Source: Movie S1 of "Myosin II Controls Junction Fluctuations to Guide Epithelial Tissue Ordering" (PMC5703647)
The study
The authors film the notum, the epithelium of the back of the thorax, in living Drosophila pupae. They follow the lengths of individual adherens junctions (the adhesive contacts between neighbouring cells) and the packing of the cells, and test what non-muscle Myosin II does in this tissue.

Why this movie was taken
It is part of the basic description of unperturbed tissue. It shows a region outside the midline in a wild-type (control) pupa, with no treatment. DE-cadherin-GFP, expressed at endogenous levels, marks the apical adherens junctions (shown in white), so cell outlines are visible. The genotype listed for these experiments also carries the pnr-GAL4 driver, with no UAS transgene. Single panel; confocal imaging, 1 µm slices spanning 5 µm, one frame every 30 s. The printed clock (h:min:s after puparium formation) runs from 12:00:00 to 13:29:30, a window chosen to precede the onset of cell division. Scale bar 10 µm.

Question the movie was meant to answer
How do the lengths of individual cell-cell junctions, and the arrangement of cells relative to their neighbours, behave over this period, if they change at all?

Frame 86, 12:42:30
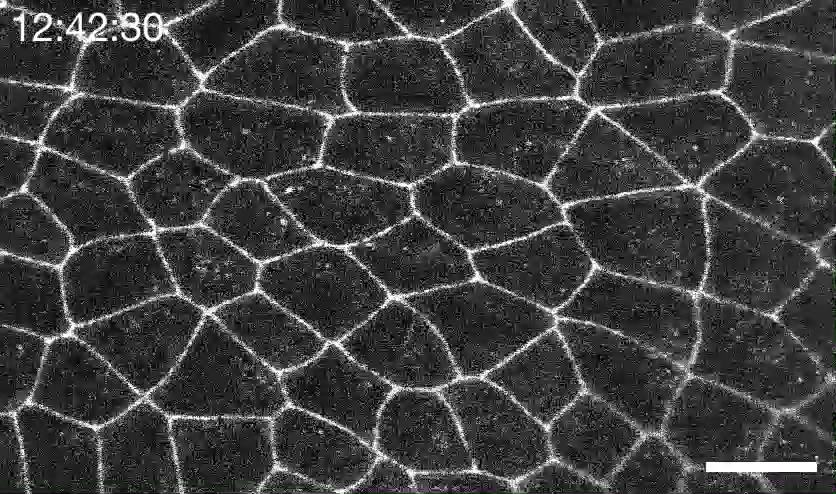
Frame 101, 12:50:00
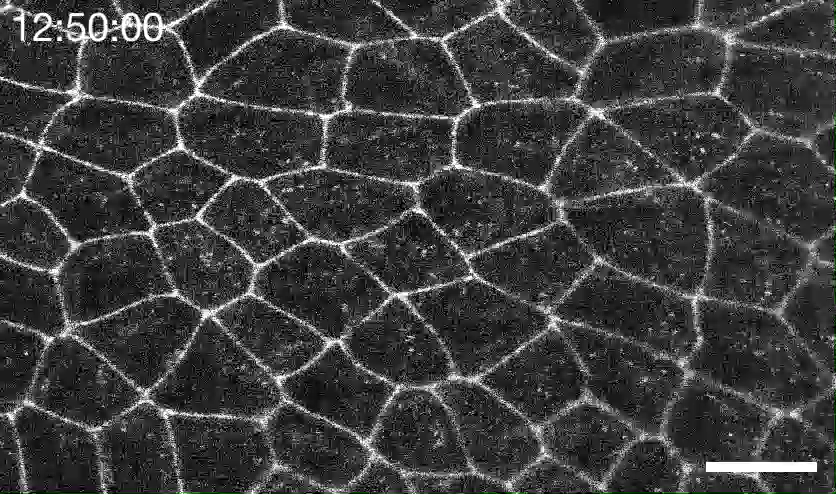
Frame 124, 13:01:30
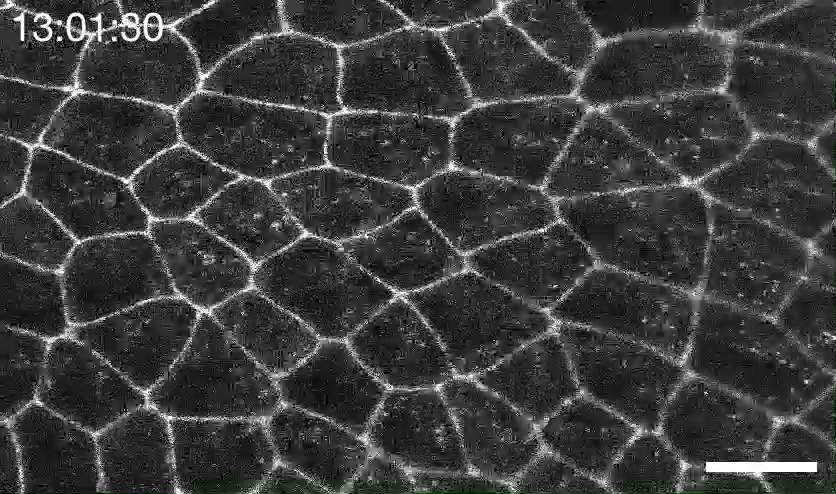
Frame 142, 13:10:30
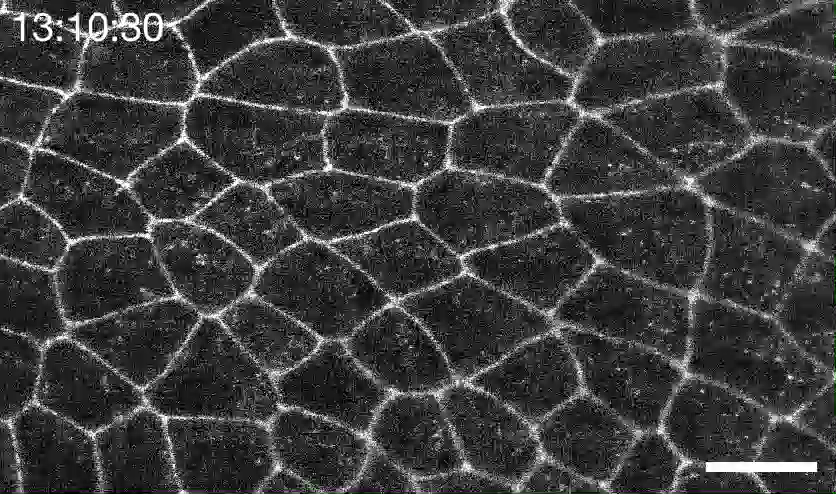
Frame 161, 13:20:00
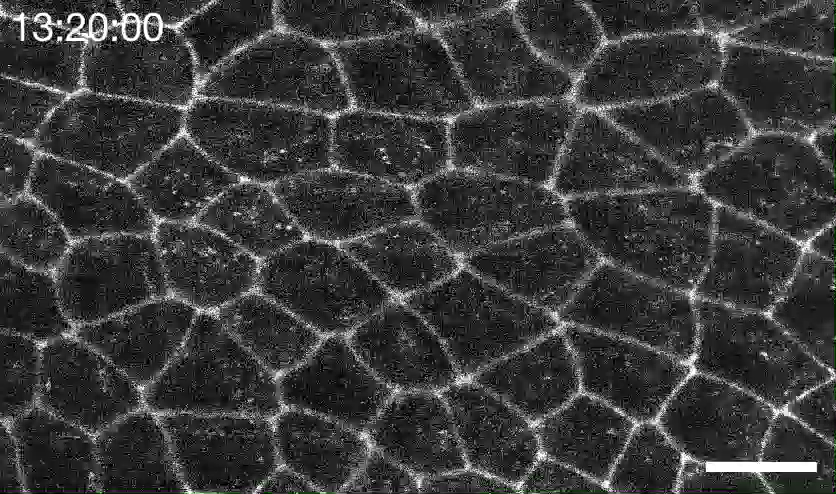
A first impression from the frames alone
Two successive vertices along one row boundary seem to offset in the same direction, as if one row of cells slid past the other. Seen: early on, the upright contacts above and below this boundary meet it almost end to end at two successive sites. From about 12:42 the upper upright contacts meet the boundary roughly 1 µm or more farther right than the lower ones at both sites. The offset is still present at about 13:09-13:29, while the boundary itself stays nearly continuous. Inference: exchanges treated as separate local T1s may be coupled by shear between rows, or by a mechanically distinct multicellular line. Independent fluctuations that happen to share a direction remain possible, as there are only two sites.

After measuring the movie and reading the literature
No row sliding, just ordinary contact-length changes
In living fly epidermis, two contact points along one line of cells both end up more offset to the right, but they changed in opposite directions first, the cell rows did not slide rightward, and about a fifth of comparable contact pairs in the same movie change together at least as much.

The reader saw that, along a boundary between two rows of notum cells, the upper upright contacts come to lie right of the lower ones at two successive sites, and proposed that one row slid past the other. What drives the motion cannot be tested here: the movie has no Myosin or tension signal and no independent pupa was available (mmc4 is a crop of this movie; mmc5 a simulation; mmc6 an ablation).

The end state is real at both sites: 1.4-2.1 um and 2.0-2.4 um in the last third. The history is not as described. Both were rightward from the first frames (0.67 and 1.80 um). Until about 12:42 they went opposite ways, site 1 growing to 1.86 um and site 2 shrinking to 0.92 um; then site 2 grew while site 1 was at first flat. Early correlation is negative by two methods (-0.54, -0.90); later the methods disagree (+0.39, -0.32). No neighbour exchange occurred at either site (0 of 180 frames each).

Nor did the rows slide rightward. Three cells above moved 0.20 um left relative to three below; an added artificial slip of 1 um was read as +0.62 um, so the test can see one. Of four stacked pairs, one moved right (+0.23 um) and three left. The left end of the same boundary lost offset, 3.1 to 1.3 um.

Some measurements lean the reader's way. The mean of the two offsets climbed from 1.02 to 2.14 um. The base of the upper middle cell moved 0.72 um right while the top of the cell below moved 0.16 um left. The row mean briefly stepped 0.17 um right after 12:42, then reversed. The right-end site drifted positive, in 101 scored frames.

Are these changes unusual? Among 97 other edge pairs placed the same way in this field, 20 changed together by at least as much as the smaller of the two target changes, and 24 had an equal or larger mean change; 23 were as anticorrelated early on by the -0.54 measure, 4 by the -0.90 measure. These pairs overlap, so the counts are descriptive. The middle cell narrowed and re-widened (12.4, 10.55, 11.9 um at its base), which explains the opposite part of the motion by geometry, but the shared part is larger (SD 0.46 against 0.24 um).

The source paper already describes fluctuating junctions, T1s without pattern in time or position (Figure 2, Figure S2) and unpolarised Myosin (Figure 4B). Directional cell sliding is known in the hindgut (PMC5997448) and vertex sliding in the germband (PMC6037471). Beyond these, only a null result at two sites remains.

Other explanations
Whole-row slip, about 3%: for it, both late offsets are rightward; against it, row slip is -0.20 um with a working control, 3 of 4 stacked pairs go left, and the left site goes the opposite way.
Local shear confined to the boundary of cells 33 and 40, without centroid motion, about 5%: for it, the midpoint difference of +0.88 um; against it, 24 of 97 ordinary pairs have mean change at least as large as the target pair. It cannot be told from fluctuation with one example.
Mechanically distinct line, about 3%: not tested here; Figure 4B shows Myosin not polarised at this stage.
Coupled T1s, under 1%: 0 exchanges at 2 sites.
Drift or focus, about 1%: relative offset is immune to rigid drift; contacts are plainly seen.

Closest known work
Nearest: PMC5703647 (source, opened): same movie and same account, stochastic junction-length fluctuation without large-scale deformation. Differs: no pairwise test of neighbouring junctions was found in what was read. What is left as new: only the null result at these two sites.
PMC6037471 (opened, passages): germband vertices slide independently along one interface but radially opposed vertices of a cell are coupled. Resemblance: the two feet of cell 33 moving inward as its area falls. Differs: fast directed T1s there; one cell and no T1 here, and shared rightward motion that radial coupling does not explain.
PMC5997448 (opened, passages): chiral cell sliding in the hindgut, measured as displacement against the subjacent neighbour without remodelling. Differs: directional there; 1 of 4 stacked pairs rightward here.
PMC6235569 (abstract only, not opened): imposed shear in an epithelium.

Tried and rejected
My first draft credited the narrowing of cell 33 as the main account; a check shows that it covers only the smaller, opposite-moving part, so it was narrowed. The idea of a special anticorrelation between the two junctions was dropped: 23 of 97 pairs match it and the mean over the 97 is -0.03. First boundary trace jumped at frames 11-25, re-traced. First watershed oversegmented, merged partly by hand. A check printed nothing, replaced by a check. mmc4 rejected as a repeat. The first null of 21 overlapping row pairs (71% at least as displaced, not checked for excluding the target) is replaced as main null by a check.

